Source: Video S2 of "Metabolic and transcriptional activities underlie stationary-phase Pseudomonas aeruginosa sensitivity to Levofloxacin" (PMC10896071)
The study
The authors treat non-growing (stationary-phase) cultures of the bacterium Pseudomonas aeruginosa with antibiotics and study how the cells respond to the fluoroquinolone levofloxacin, which inhibits DNA topoisomerases. They compare strains, a recA deletion and E. coli.

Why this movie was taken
It is the second biological replicate for wild-type strain PAO1. Cells were grown for 16 h to stationary phase in succinate medium with SytoxBlue (not described as part of this merged view), diluted in PBS and seeded on a 1.5% agarose pad made from the culture's own cell-free spent medium, with 5 µg/mL levofloxacin (about 15 times the MIC) and 16 µM propidium iodide. Levofloxacin is present throughout; imaging starts about 30 min after seeding. Single panel: phase contrast (grey) merged with propidium iodide (red), which enters cells with compromised membranes and is used to mark non-viable cells. 63x objective, 37 °C, one frame every 10 min for 24 h; printed clock in h:min. Scale bar 20 µm.

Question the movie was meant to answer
What happens to the shape, integrity and propidium iodide staining of individual cells during levofloxacin treatment, and when?

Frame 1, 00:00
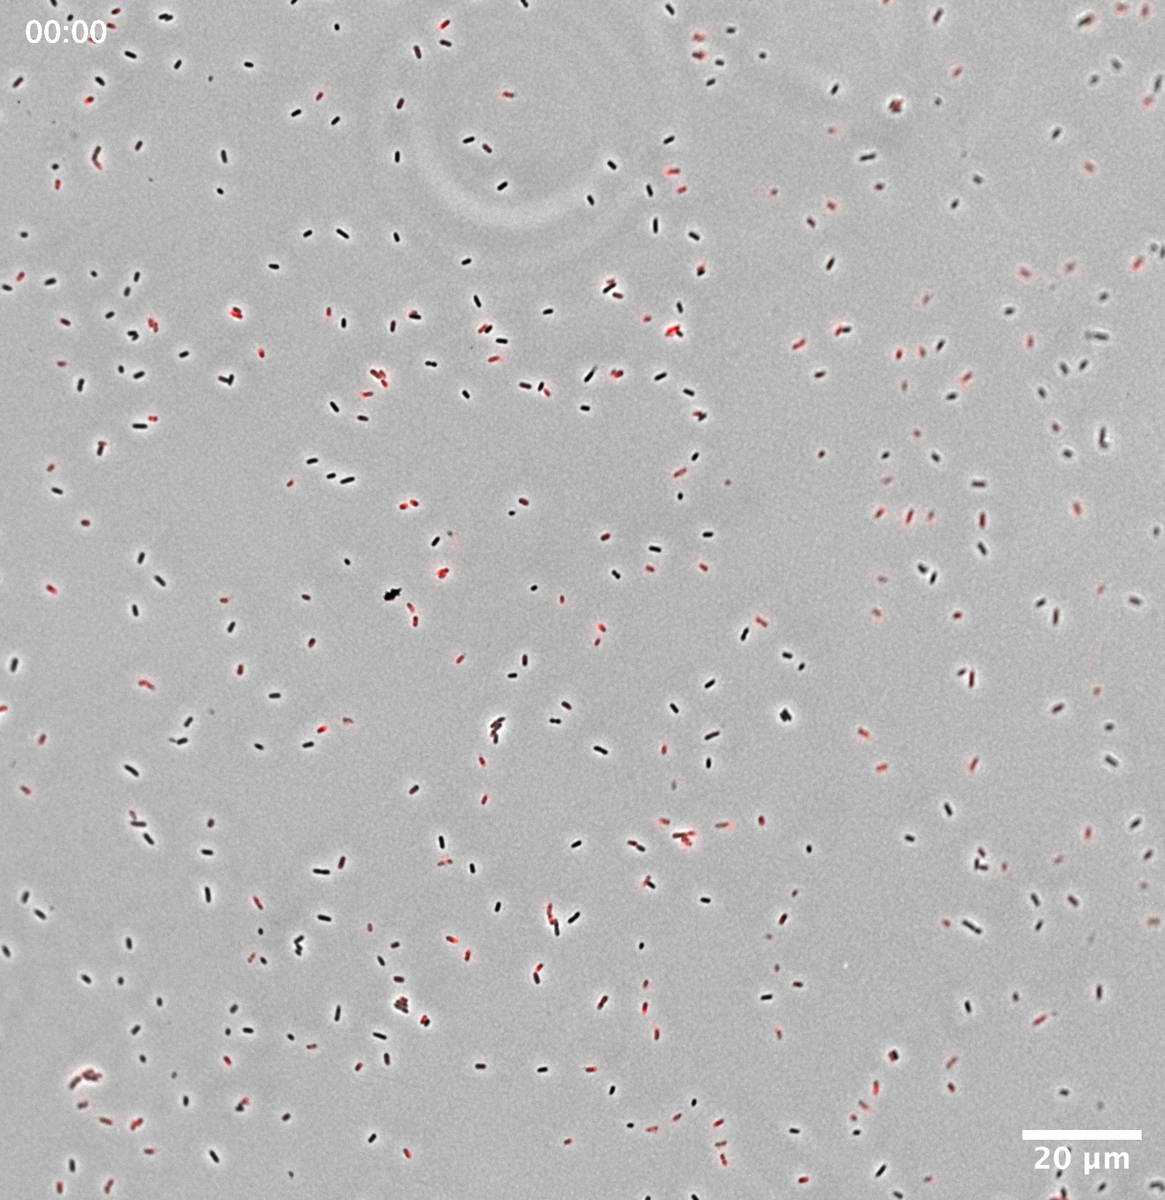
These are *Pseudomonas aeruginosa* cells that have stopped growing because succinate ran out, and the spent-medium pad is meant to keep them starved. Starved cells still transcribe and maintain their DNA at a low rate, so gyrase and topoisomerase IV still cut and reseal it. Levofloxacin is known to trap these enzymes on cleaved DNA, which can produce double-strand breaks. RecA loaded on damaged DNA promotes repair and triggers the SOS response, which can block division and, in this species, induce pyocin genes and their lysis enzymes. The experiment asks whether such damage changes the shape or breaches the envelope of cells that are not growing, and when.

About 30 minutes into exposure, the population is already mixed. Most cells are short, phase-dark rods about 1–2 µm long that exclude propidium iodide, so their envelopes are intact and their cytoplasm dense. I see no long filaments or obviously swollen cells. A substantial minority stain, and many of these look paler in phase, consistent with lost cytoplasmic content, yet they remain rod-shaped. They may have died in the old culture, during handling or early in treatment; one frame cannot tell. Dye exclusion shows an intact membrane, but says nothing about DNA damage or the ability to regrow.

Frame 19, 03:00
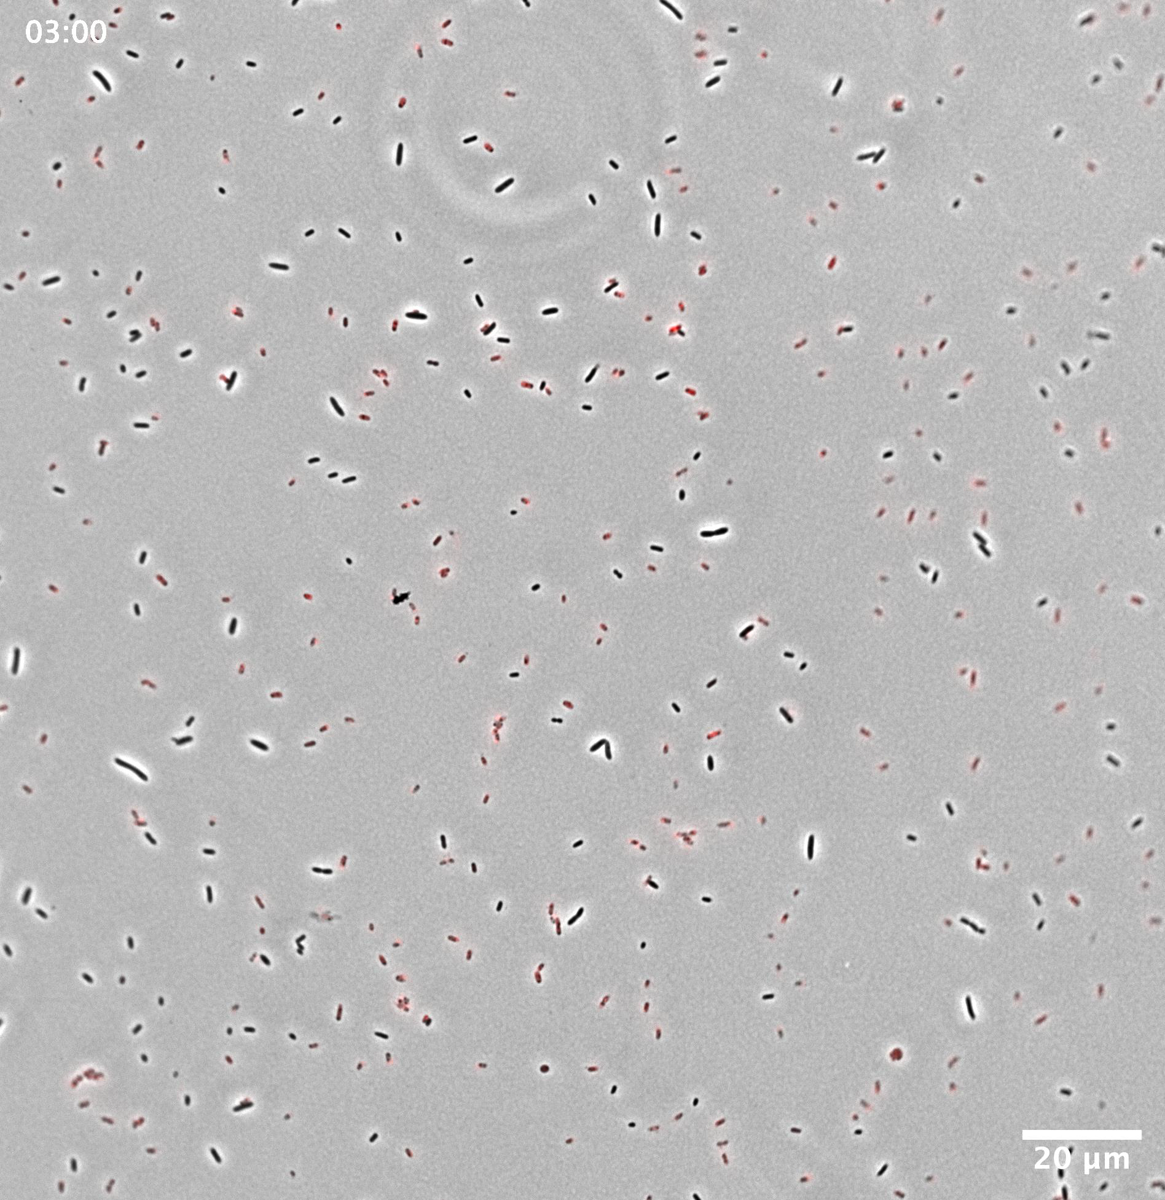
A subset of the starved cells has begun to enlarge under levofloxacin, most clearly from about 01:30. Some rods of 2–3 µm now reach 5–7 µm and remain phase-dark and dye-excluding. Length gained without visible dilution suggests they are making wall and cytoplasm, not just taking up water, so these cells are no longer strictly non-growing; traces of nutrient, perhaps from dead cells, could fuel it. Lengthening without separation fits an SOS division block, but cells lacking RecA also elongate in the companion movies, so SOS is not needed for it. Nor is division blocked everywhere: one enlarging rod constricts by 02:00, and by 02:30–02:50 its two halves lie at an angle as separate, still dark cells. Most intact cells change little.

Integrity fails by more than one route. Several short rods take up propidium iodide without elongating first, keeping their outline. By contrast, a constricted rod of about 7 µm, dark at 02:20, is a pale remnant at 02:30, so its contents escaped abruptly. Another rod, straight and unstained at 02:50, is round and faintly stained at 03:00, so loss of rod shape and membrane leakage fell within one ten-minute step. In *P. aeruginosa*, DNA damage can induce the pyocin-cluster endolysin, which causes rounding and explosive lysis [PMC4834629]; that is a plausible cause here, not a demonstrated one.

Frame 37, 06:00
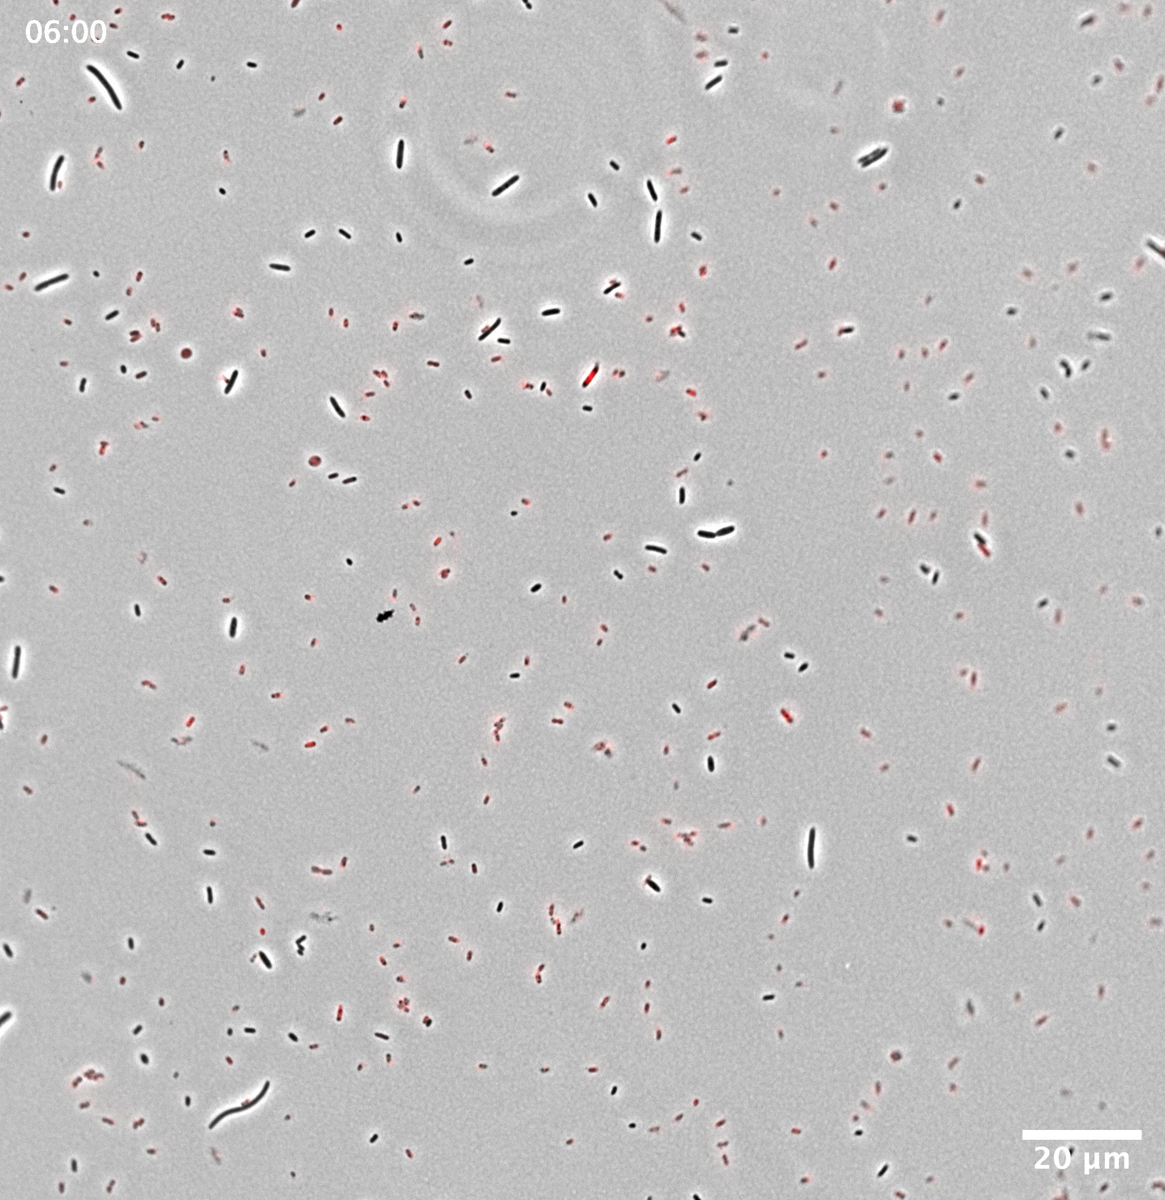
Envelope failure accelerates: more cells lose integrity between 03:00 and 06:00 than in the three hours before, in both grown and little-grown cells. Most newly stained cells are short rods that hardly elongated, while many other short, dense rods remain unchanged. A few survivors keep elongating without separating: one goes from about 4 to 13 µm and another from about 4 to 9 µm.

Other enlarged rods empty abruptly; the long rod dark at 03:00 is a pale remnant by 03:10. Several rods instead round up and stain within the same ten minutes, at about 03:10, 05:30 and 06:00. The round cell noted at 03:00 and the one from 03:10 stay round and stained for more than an hour, then collapse to small remnants by 04:20–04:40. In biofilms of this species, round cells usually burst within a minute and exclude dye until then [PMC4834629], so these bodies burst late or leaked without bursting. Loss of shape suggests local failure of the wall, as pyocin-cluster endolysin could cause, though other enzymes that cut peptidoglycan are not excluded. One remnant is elongated again along the original axis, so part of the wall sacculus probably survived.

One elongated rod takes up dye at 05:10–05:20 yet stays dark and rod-shaped, so its membrane leaks while its wall and DNA largely persist. Pale remnants stain weakly, probably because their DNA has escaped, so dye brightness alone would undercount lysis.

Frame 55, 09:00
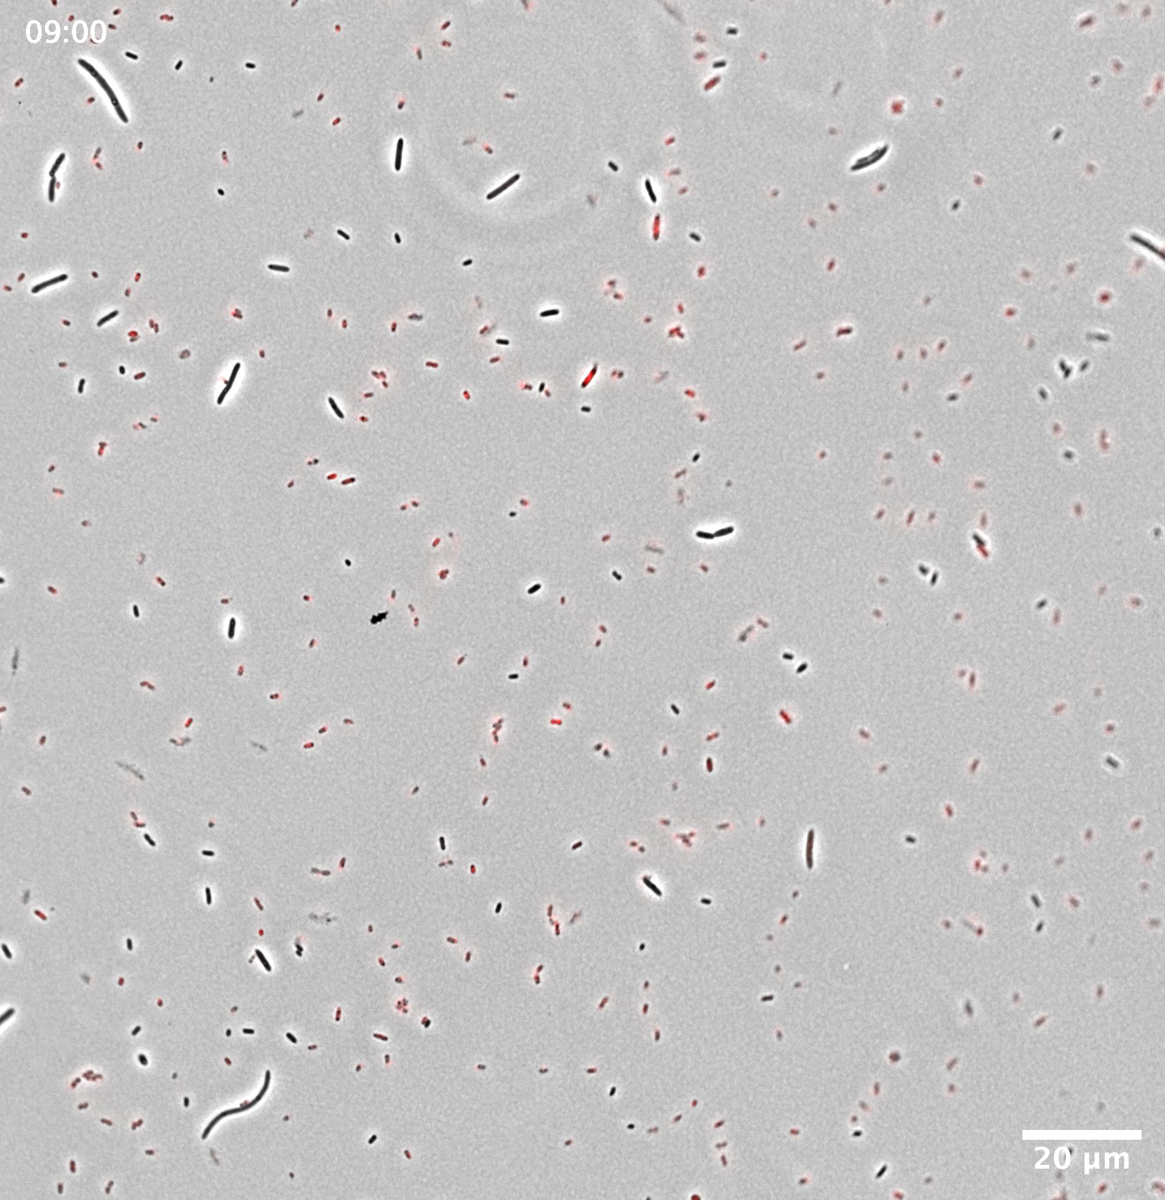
Elongation and envelope failure continue side by side under levofloxacin, in different cells. The two longest survivors still lengthen, from about 9 to 13 µm and from about 13 to 16–17 µm, staying dark and dye-excluding, so they still make envelope and cytoplasm. Another roughly doubles to 7 µm. One elongated rod constricts near its middle around 07:00–07:30 and then kinks sharply there, probably another division despite the drug.

Elongated rods again die by several routes. Some abruptly become pale remnants, including one still dark at 07:30 and emptied by 07:40, as expected if the wall ruptures. Another of about 6–7 µm is rod-shaped at 08:00, round at 08:10 and a thin, rod-shaped remnant at 08:20. Much of its sacculus probably kept its form, so a local breach, not wholesale loss of the wall, could have let the cell body bulge and burst. Another admits propidium iodide by 06:30 and is bright by 07:00, but keeps its rod shape for two more hours, so its membrane has failed while its wall holds. Swollen, stained cells seen earlier have shrunk to faint remnants.

Several short rods also become stained without elongating: remaining small does not guarantee integrity. Many nevertheless still exclude dye.

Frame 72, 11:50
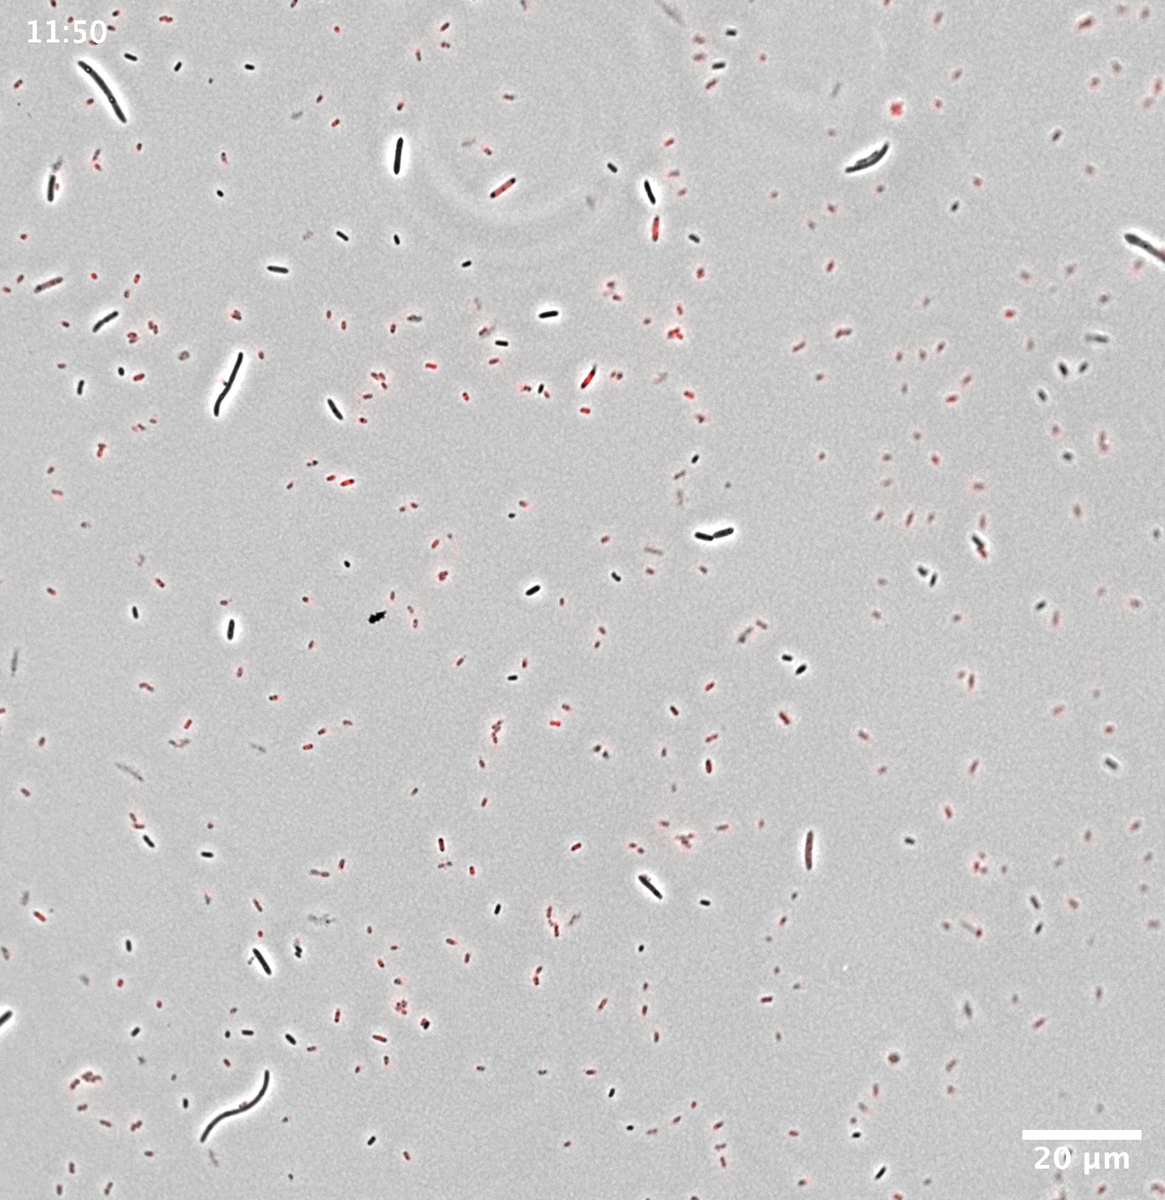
Growth under levofloxacin is slowing in most of the enlarged cells. The two longest filaments stay near 13 and 16–17 µm and remain dark and dye-excluding, so they have stalled with their membranes still intact. Spent nutrients or accumulated DNA damage could explain this. One rod is the exception, lengthening steadily from about 7 to 11 µm.

Slow permeabilization is now the more conspicuous route of death. Two elongated rods begin to stain around 10:00–10:20 and brighten or pale over the next hour or more while keeping their rod shape, so dye entry does not require their walls to burst. A few short rods also stain without lengthening.

Abrupt loss continues too: in a kinked, constricted pair, one half is a pale remnant by 10:00 while its partner stays dark through 11:50. The two halves must already have had separate cytoplasms, so septation was probably complete and the division block is not universal. Neighbours in the same surroundings thus meet different fates, while many short rods still exclude dye.

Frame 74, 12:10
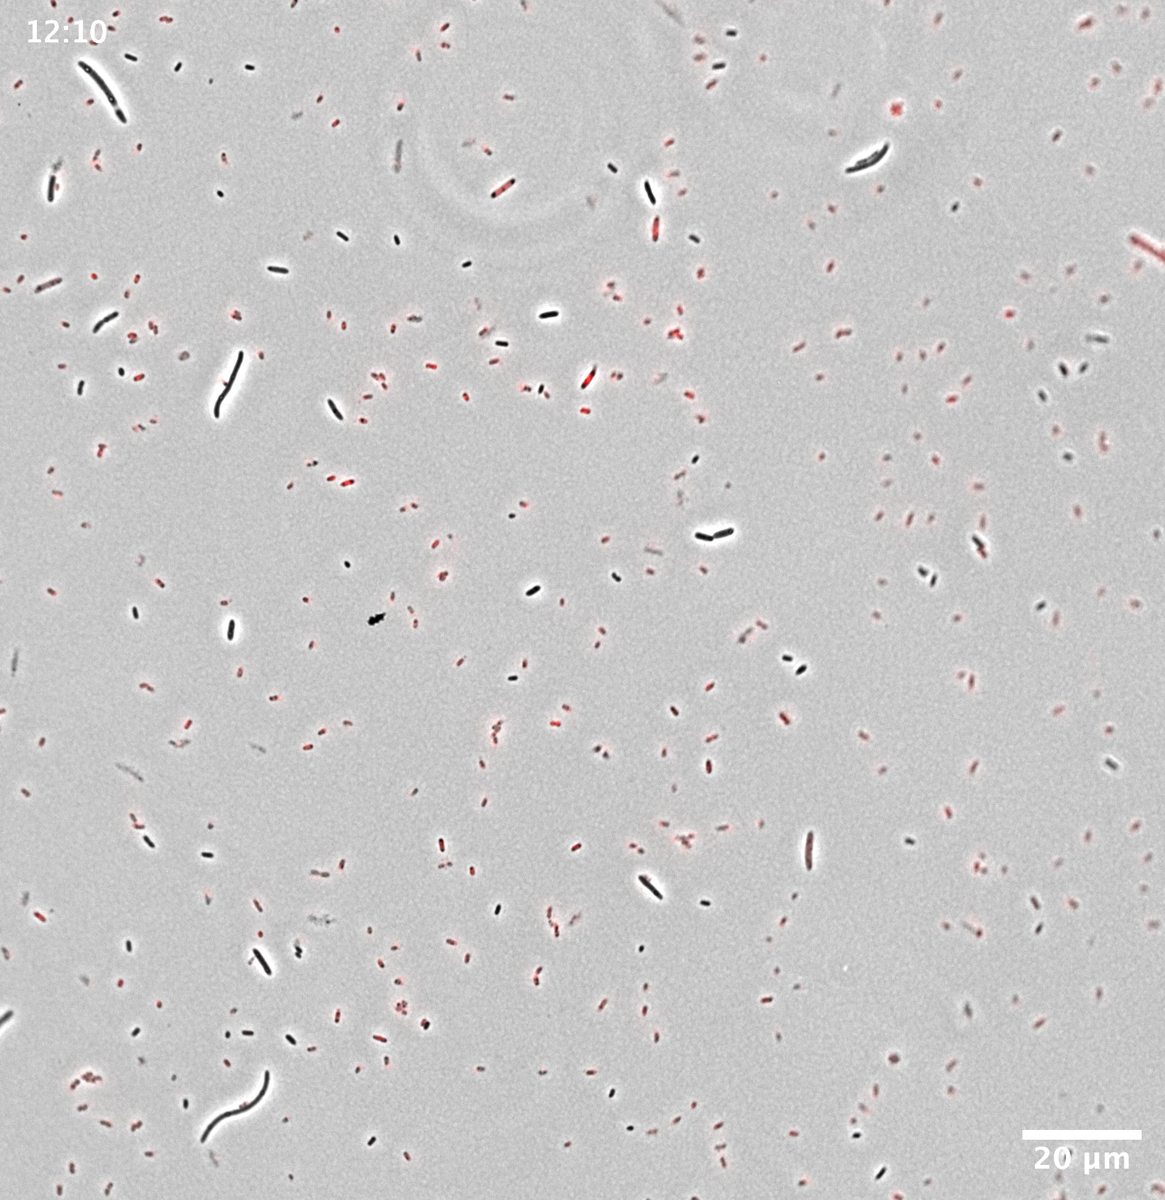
Envelope failure strikes two more enlarged cells under levofloxacin, both within one ten-minute step. A rod of about 6 µm, dark and dye-excluding at 11:50, is a pale, barely stained remnant of similar length by 12:00, so most of its contents escaped at once, probably through a sudden wall breach. Over the same step, a filament extending past the field edge takes up propidium iodide along its visible length and pales, yet stays rod-shaped. Its membrane has failed while its wall still holds and stainable nucleic acid remains inside. This qualifies my 11:50 description: permeabilization without bursting can also be fast.

The roughly 13 µm filament develops a pale gap by 12:00 that sets off a short, dark end segment, and neither part stains. This could be an off-centre septum or local retraction of the cytoplasm, perhaps an early sign of envelope trouble; phase contrast cannot tell. The 16–17 µm filament and many short rods remain intact.

